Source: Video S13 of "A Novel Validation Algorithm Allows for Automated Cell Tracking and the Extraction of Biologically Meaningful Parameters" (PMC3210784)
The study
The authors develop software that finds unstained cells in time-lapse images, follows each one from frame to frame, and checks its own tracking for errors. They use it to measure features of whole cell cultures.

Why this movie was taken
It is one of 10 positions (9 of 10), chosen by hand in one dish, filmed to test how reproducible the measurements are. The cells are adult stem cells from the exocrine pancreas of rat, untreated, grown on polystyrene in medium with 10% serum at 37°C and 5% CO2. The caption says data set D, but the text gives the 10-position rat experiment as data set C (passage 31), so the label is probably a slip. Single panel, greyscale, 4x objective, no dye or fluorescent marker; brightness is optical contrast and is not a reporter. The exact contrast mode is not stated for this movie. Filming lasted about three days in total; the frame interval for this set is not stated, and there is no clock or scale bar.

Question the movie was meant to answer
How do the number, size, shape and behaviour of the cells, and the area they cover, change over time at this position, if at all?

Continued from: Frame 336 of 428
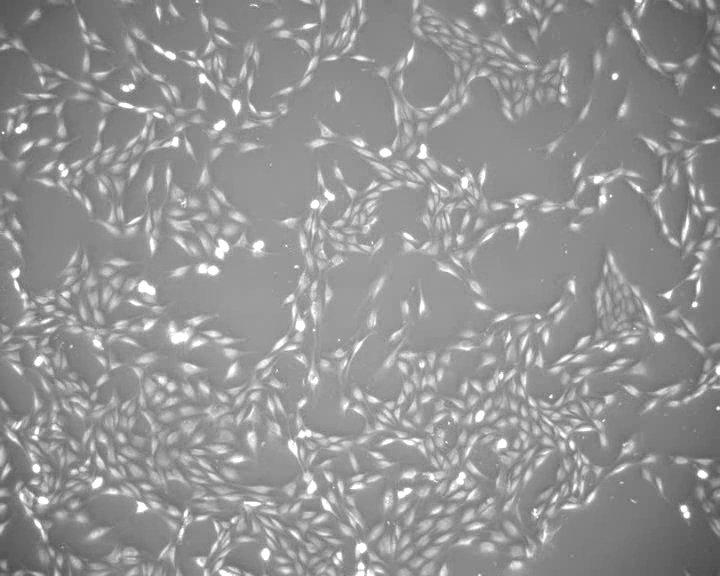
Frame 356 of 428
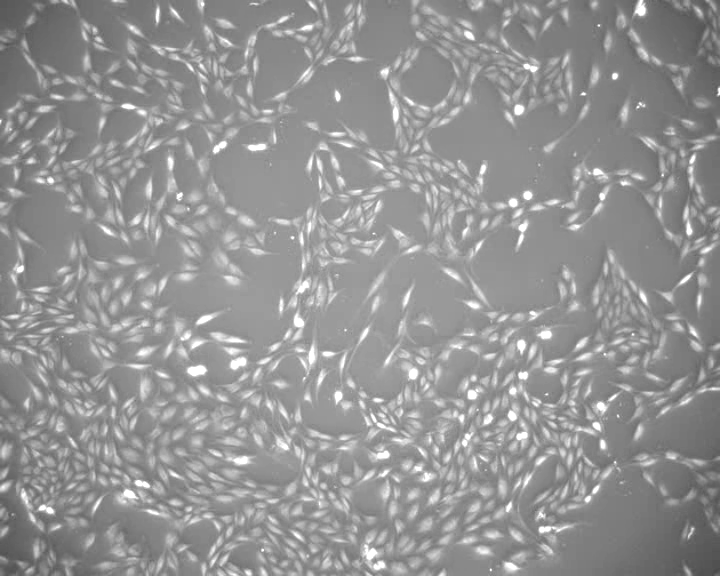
The culture is still growing, to roughly 1,240 to 1,350 cells over about 62% of the plastic, with local mitotic waves in both sparse networks and dense sheets. In the upper-left network many cells are round around frames 343 to 346, and by 356 most have respread as a denser mesh. At lower left, a cell within the packed sheet rounds at frame 339, is two-lobed at 343 and flattens by 346, so it divides with neighbours on every side. At a gap above that sheet, one cell is round by frame 353 while its neighbour is still flat; both are two-lobed at 356, so entry and splitting can take only about three frames.

Cells bordering the upper-central loop also round around frame 349, and by 356 slender cells, probably including their daughters, line it as a nearly complete ring. At right, the tapered cell on the site of the old fixed round body rounds by frame 350 and is two cells by 356, so a viable cell occupies that site.

Ragged small bodies at upper and lower right suggest some death, but growth continues. One compact cell in open plastic at upper centre has held its place since the film began. It carried processes until about frame 145, withdrew them by 160 and has not divided, so it is attached but probably arrested.

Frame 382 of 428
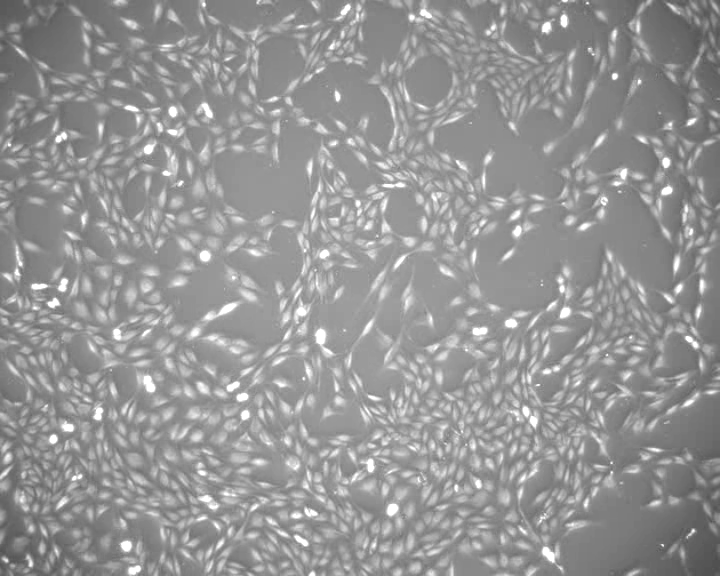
The culture is still growing, to roughly 1,460 to 1,600 cells over about 70% of the plastic, and crowding has not visibly stopped division even in the densest sheet. At lower left, most cells are flat at frame 378, yet by 382 several within the sheet are round or two-lobed. The two-lobed pairs at the gap above had flattened by frame 360, so mitosis and respreading remain fast.

In the lower part of the upper-left network, a cluster of cells around a small gap is rounded by frame 367, two-lobed by 369 and partly flattened by 373, another local wave. At lower right, the many round cells of frame 356 settle into a tight mosaic of small cells. Its cells probably have less plastic each, so crowding now limits spreading more clearly than it limits division.

A spindle jutting into the gap at left stays elongated while cells at its base divide. The lone compact cell in upper-central open plastic still has not divided or spread again, strengthening the arrested reading. Bare plastic shrinks mainly inside networks; wide areas persist at upper right and lower right.

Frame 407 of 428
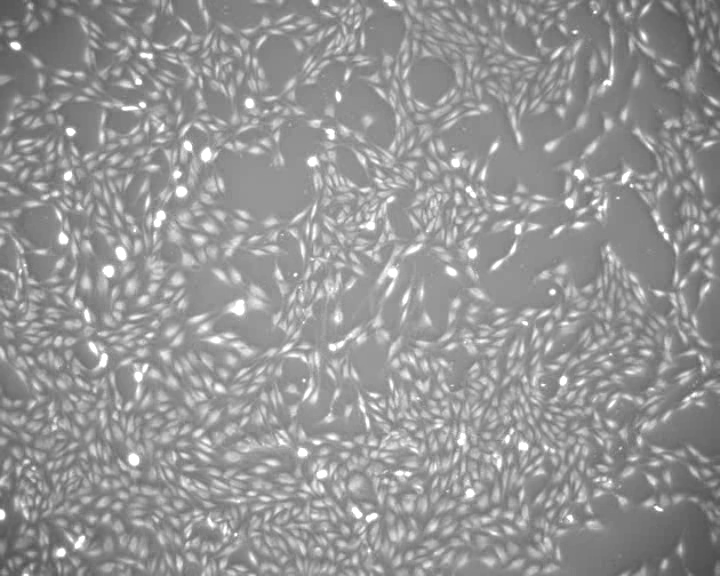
The culture is still growing, to roughly 1,700 to 1,850 cells over nearly 80% of the plastic, and the lower half is turning into an almost continuous sheet of small, mostly spindle-shaped cells, often aligned locally. Division continues inside it: the two-lobed pairs at lower left flatten within about four to eight frames, while other cells round up with neighbours on all sides. Growth therefore still fills space without an obvious contact block, although daughters have less plastic to spread on.

Left of centre, a string of rounded cells stands out by frame 407, probably another local mitotic wave. The spindle jutting into the nearby gap behaves differently: its tip thickens by frame 390, then stays bulky and tapered through 405, pressed against the cell at its base. At frame 406 it abruptly draws in its process and rounds up, so it may now be entering mitosis.

At lower right, the sheet advances into bare plastic, probably through division and crawling. The round hole at upper centre stays open but has lost roughly a tenth of its area over this interval, and the lone compact cell remains unspread.

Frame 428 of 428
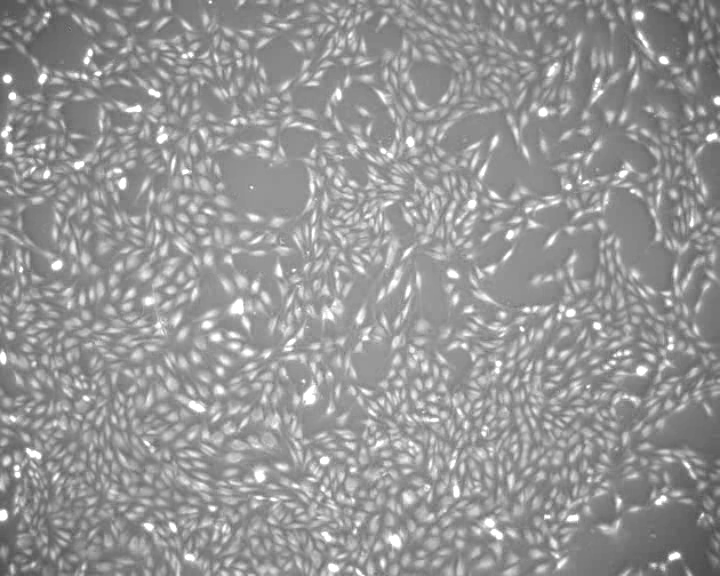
The culture ends as a nearly continuous sheet that is still dividing: roughly 1,900 to 2,100 cells cover about 84% of the plastic. The string of rounded cells left of centre was a mitotic wave: most have split or flattened by frame 414. Division then appears in adjacent cells, which cluster as bright, rounded bodies at frame 417, are small daughters by 421 and blend into the sheet by 425. Another wave begins at the upper left edge around frame 421.

The bulky cell beside the gap was a late divider. It stays round until about frame 409, lengthens at 410, is cleft at 411, and by 414 one slender daughter points into the gap while the other stays bulky beside its neighbour. Two flat cells next to it round up around frames 417 to 421, leaving smaller cells.

The upper-central hole keeps shrinking, and the larger gap left of centre narrows as cells align along its rim, perhaps through tension along linked cells. The lone compact cell ends among neighbours, still undivided.

If the film evenly spans three days, growth from about 90 cells means doubling about every 16 hours on average. The pace probably slows to about 19 hours after frame 356, although overlapping cells could hide part of the gain. Crowding limits spreading and may slow growth, but has not stopped division.

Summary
These pancreas-derived cells fill the plastic by repeated, mostly unsynchronised division. At frame 1, roughly 90 separate spindle and triangular cells cover about 7% of the surface. Through the film, spread cells withdraw their processes, round up, split and respread, often within 3 to 10 frames. Rounding probably reflects loosened adhesions and cortical tension; respreading would rebuild grip and polarity. Sisters stay close, so division makes clusters and chains by frame 156 and branching networks by frame 251. Mitosis both breaks these links, as processes retract, and rebuilds them, as daughters lengthen. By frame 321 the lower half is mostly dense network and sheet; by frame 428 a nearly continuous sheet of roughly 1,900 to 2,100 cells remains broken by gaps, with probable mitoses still scattered through it. A few cells fragment or drift loose, and one attached cell at upper centre never divides, but division far outpaces loss. If the film evenly spans three days, the average doubling time is about 16 hours.

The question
The movie answers it partly. Number and covered area clearly rise: about 90 cells on 7% of the plastic (frame 1), 240 on 16% (frame 156), 520 on 31% (frame 251), 950 on 51% (frame 321) and 2,000 on 84% (frame 428). Covered area per cell falls by roughly 40%, as crowding limits spreading. Shape shifts from isolated spindles to linked, locally aligned spindles and packed mosaics. Behaviour shifts from separate crawling to movement within networks, while division continues to the end. Doubling takes about 14 hours between frames 180 and 305 and about 19 hours after frame 356, so growth probably slows late. Counts carry an error of perhaps 5 to 10%, overlap in the final sheet could exaggerate the slowing, and I measured no crawling speed. Without a stated frame interval, hours are conditional. Position 8 of the same set, counted the same way, follows nearly the same course (7% to 86% covered, with similar counts). That supports reproducibility, but two positions cannot establish it.

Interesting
1. Neighbours often divide in local waves (frames 220–227, 290–294, 313–321). Relatives in other cultures share cycle timing (PMC7018508), so inherited timing in sister families is likely; local signals could contribute. I am confident of the clustering, not its cause. Lineage tracking with a FUCCI cell-cycle reporter, comparing related with unrelated neighbours, would separate these.

2. Some groups stay tightly packed despite free plastic, notably the right-hand mosaic (frame 251, still compact at 321), while others form chains. This could mean clonal differences in adhesion or migration. I am moderately sure of the difference, unsure of clonality. Barcoding, cadherin staining and replating of isolated clones would test it.

3. Bare gaps become rounded and rimmed by aligned cells. The upper-central hole stays round from about frame 356 to 428 while losing roughly 40% of its area. Tension along linked cells may round the rim and draw it in, but crawling or division along the edge could also do so; in epithelia both cable contraction and crawling close gaps (PMC4510701). The cause here is speculative. Laser cutting of the rim, myosin inhibition and actin imaging could distinguish them.

